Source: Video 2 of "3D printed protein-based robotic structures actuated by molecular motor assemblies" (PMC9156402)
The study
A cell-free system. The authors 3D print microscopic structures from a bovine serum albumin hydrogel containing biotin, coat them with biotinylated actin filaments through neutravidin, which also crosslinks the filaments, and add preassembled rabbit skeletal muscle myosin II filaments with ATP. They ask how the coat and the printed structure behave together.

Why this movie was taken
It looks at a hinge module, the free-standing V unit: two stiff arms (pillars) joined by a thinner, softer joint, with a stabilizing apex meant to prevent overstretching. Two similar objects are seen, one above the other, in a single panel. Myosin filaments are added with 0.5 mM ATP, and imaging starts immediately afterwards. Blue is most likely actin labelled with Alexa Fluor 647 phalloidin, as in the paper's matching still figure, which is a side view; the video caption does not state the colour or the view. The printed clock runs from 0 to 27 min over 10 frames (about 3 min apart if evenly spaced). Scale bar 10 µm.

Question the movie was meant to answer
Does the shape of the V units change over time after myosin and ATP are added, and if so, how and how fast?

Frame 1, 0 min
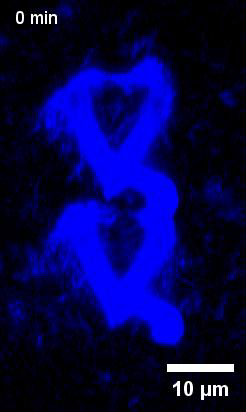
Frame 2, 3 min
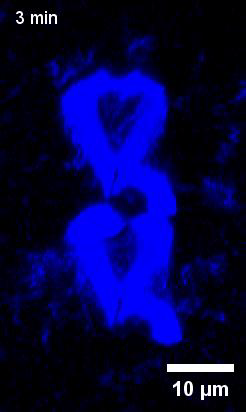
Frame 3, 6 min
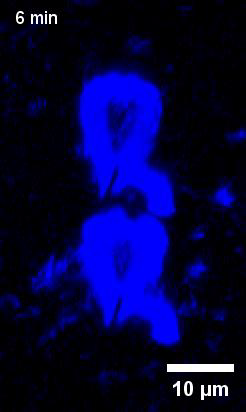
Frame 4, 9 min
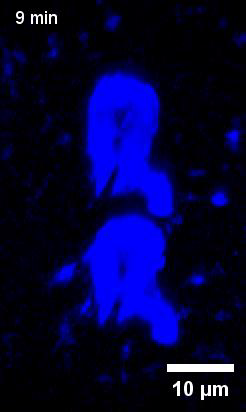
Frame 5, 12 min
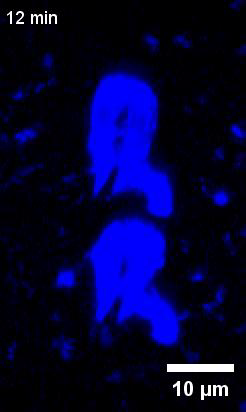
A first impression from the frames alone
An actin coat with added myosin folds a free-standing printed hinge within about 9-12 min, with the rate tapering. Seen: both units go from open Vs to almost closed forms. Most of the narrowing occurs by 9 min and only small changes follow 12 min. Established: myosin II can contract crosslinked actin. Inference: tension in the anchored coat bends the soft joint until elastic resistance, arm contact, full compaction or lower ATP stops it. The two units close on a similar schedule and continue after their actin links part, so each appears to act as an independent actuator. The taper carries mechanical information, but its cause is open.

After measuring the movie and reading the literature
Motor-powered protein skin closes a tiny printed hinge
After muscle motor proteins and fuel are added, two of two microscopic V-shaped gel hinges coated with actin narrow to about half their width, mostly within 9-12 minutes, and then stop, which the source paper itself already shows and plots.

What is missing comes first: this movie has no control without myosin or ATP and no gel label, so it shows the closing but not its cause. The cause rests on other material in the paper.

Two of two printed V units close. The upper narrows from 17.9 to 8.0 µm at arm height and the lower from 18.5 to 6.9 µm. Between 77 and 84% of this is done by 9 min and 84-92% by 12 min. The feet stay within 0.2 pixel and no frames repeat. The display is clipped, so edges are usable but brightness is not.

Only actin is visible, so the coat might have filled the gap while the gel stayed open. Against that, the slit at the apex widens in both units, as rotating arms would make it do. Where the gel itself is imaged, all five opening angles in Fig. 3b are open without myosin and folded with it. In Video 3, 21 of 29 gel V units close within 6 min, all 21 reopen in high ATP and 20 close again after washing. Eight of 29 do not close, and their signal fades; tilt, focus or coat loss were not separated. So motors fold the gel in most, not all, units.

The rate first rises from about 0.8 to 1.2 µm/min at the arm ends, but not in the two rows nearer the joint. The paper states an acceleration then deceleration phase, citing this video. Extended Data Fig. 8d prints what looks like the upper unit, and 8e plots its velocity course (n = 3) with a peak near 1.3 µm/min at 6 min.

Two claims of the first reading are too wide. Independence of the units is barely tested, because the actin bridge parts between 6 and 9 min, when most closing is over. And the anchored arm is not still: in the upper unit its edge moves in by 2-3 µm, partly coat thinning; the published folding/bending diagram covers bent arms.

Why it stops is unknown. Tips meet in Extended Data Fig. 8d, which favours contact, but Video 3 units closed to only 5.0-7.9 µm between tips with 3 µm arms by design, before high ATP interrupted them. Force balance is nearly as likely. The paper models ring kinetics with load-dependent motor binding; free actomyosin sheets also speed up and then decay.

Verdict: real, and the published result of this very movie.

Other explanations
1. Only actin compacts while the gel stays open. Against: slit opening in 2 of 2, gel-channel folding. About 2%.
2. Drift, focus or display artefact. Against: feet fixed to 0.2 px while arm edges move several µm. About 1%.
3. Pipetting flow or passive shrinkage. Against: feet unchanged, closure sustained, Fig. 3b contrast, ATP reversal. No control in this movie; the ATP changes also involve pipetting. About 2-3%.
As causes of the taper:
4. ATP depletion. Against: adding ATP opens 21 of 21 closed units, but lower ATP could also leave motors bound in a closed state, so this does not exclude it. No regeneration system found in the passages read. About 10%.
5. Elastic/motor force balance without arm contact, as in stiff pillar rings. About 40%.
6. Full compaction of the coat: cannot be measured in a saturated display. About 5%, or part of 5.

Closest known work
PMC9156402 (source; opened) is the nearest: same experiment, apparently same unit, same kinetics, plus what the movie lacks (n = 3 velocity plot, no-myosin images, ATP reversal). What is left as new: nothing firm; only inward movement of the anchored arm and the timing of the bridge parting are not stressed.
PMC6018151 (opened, passages): free actomyosin sheets; edge speed rises about linearly, then decays exponentially. Same rise and decay; no printed gel.
PMC5067607 (opened, passages): light-activated actomyosin gels; peak speed delayed; contraction ends at maximal packing or when the gel is too elastic. Same stopping ideas; no hinge.
PMC5007339 (not opened; abstract): cooperative contraction of disordered networks.

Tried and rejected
Width at threshold 220, and lower-unit frame 1 at threshold 140: mask fails. Lower-unit lumen area: open outline at 0-3 min makes zeros meaningless. Sigmoid against exponential: sigmoid lower in AIC in 4 of 4 rows (by 2.8 to 28.2), but 10 points and no small-sample correction, and one row is below a useful margin. Video 3 spot separation gave false zeros when spots merged; a hand-picked 11 units gave 8 closing; replaced by all 29 detected pairs after a failed memory-limited run. Intensity compaction: saturated. Using designed arm thickness to prove contact: rejected, since the print scale of this unit is unclear and the coat adds width. Independence of the two units: not testable here.

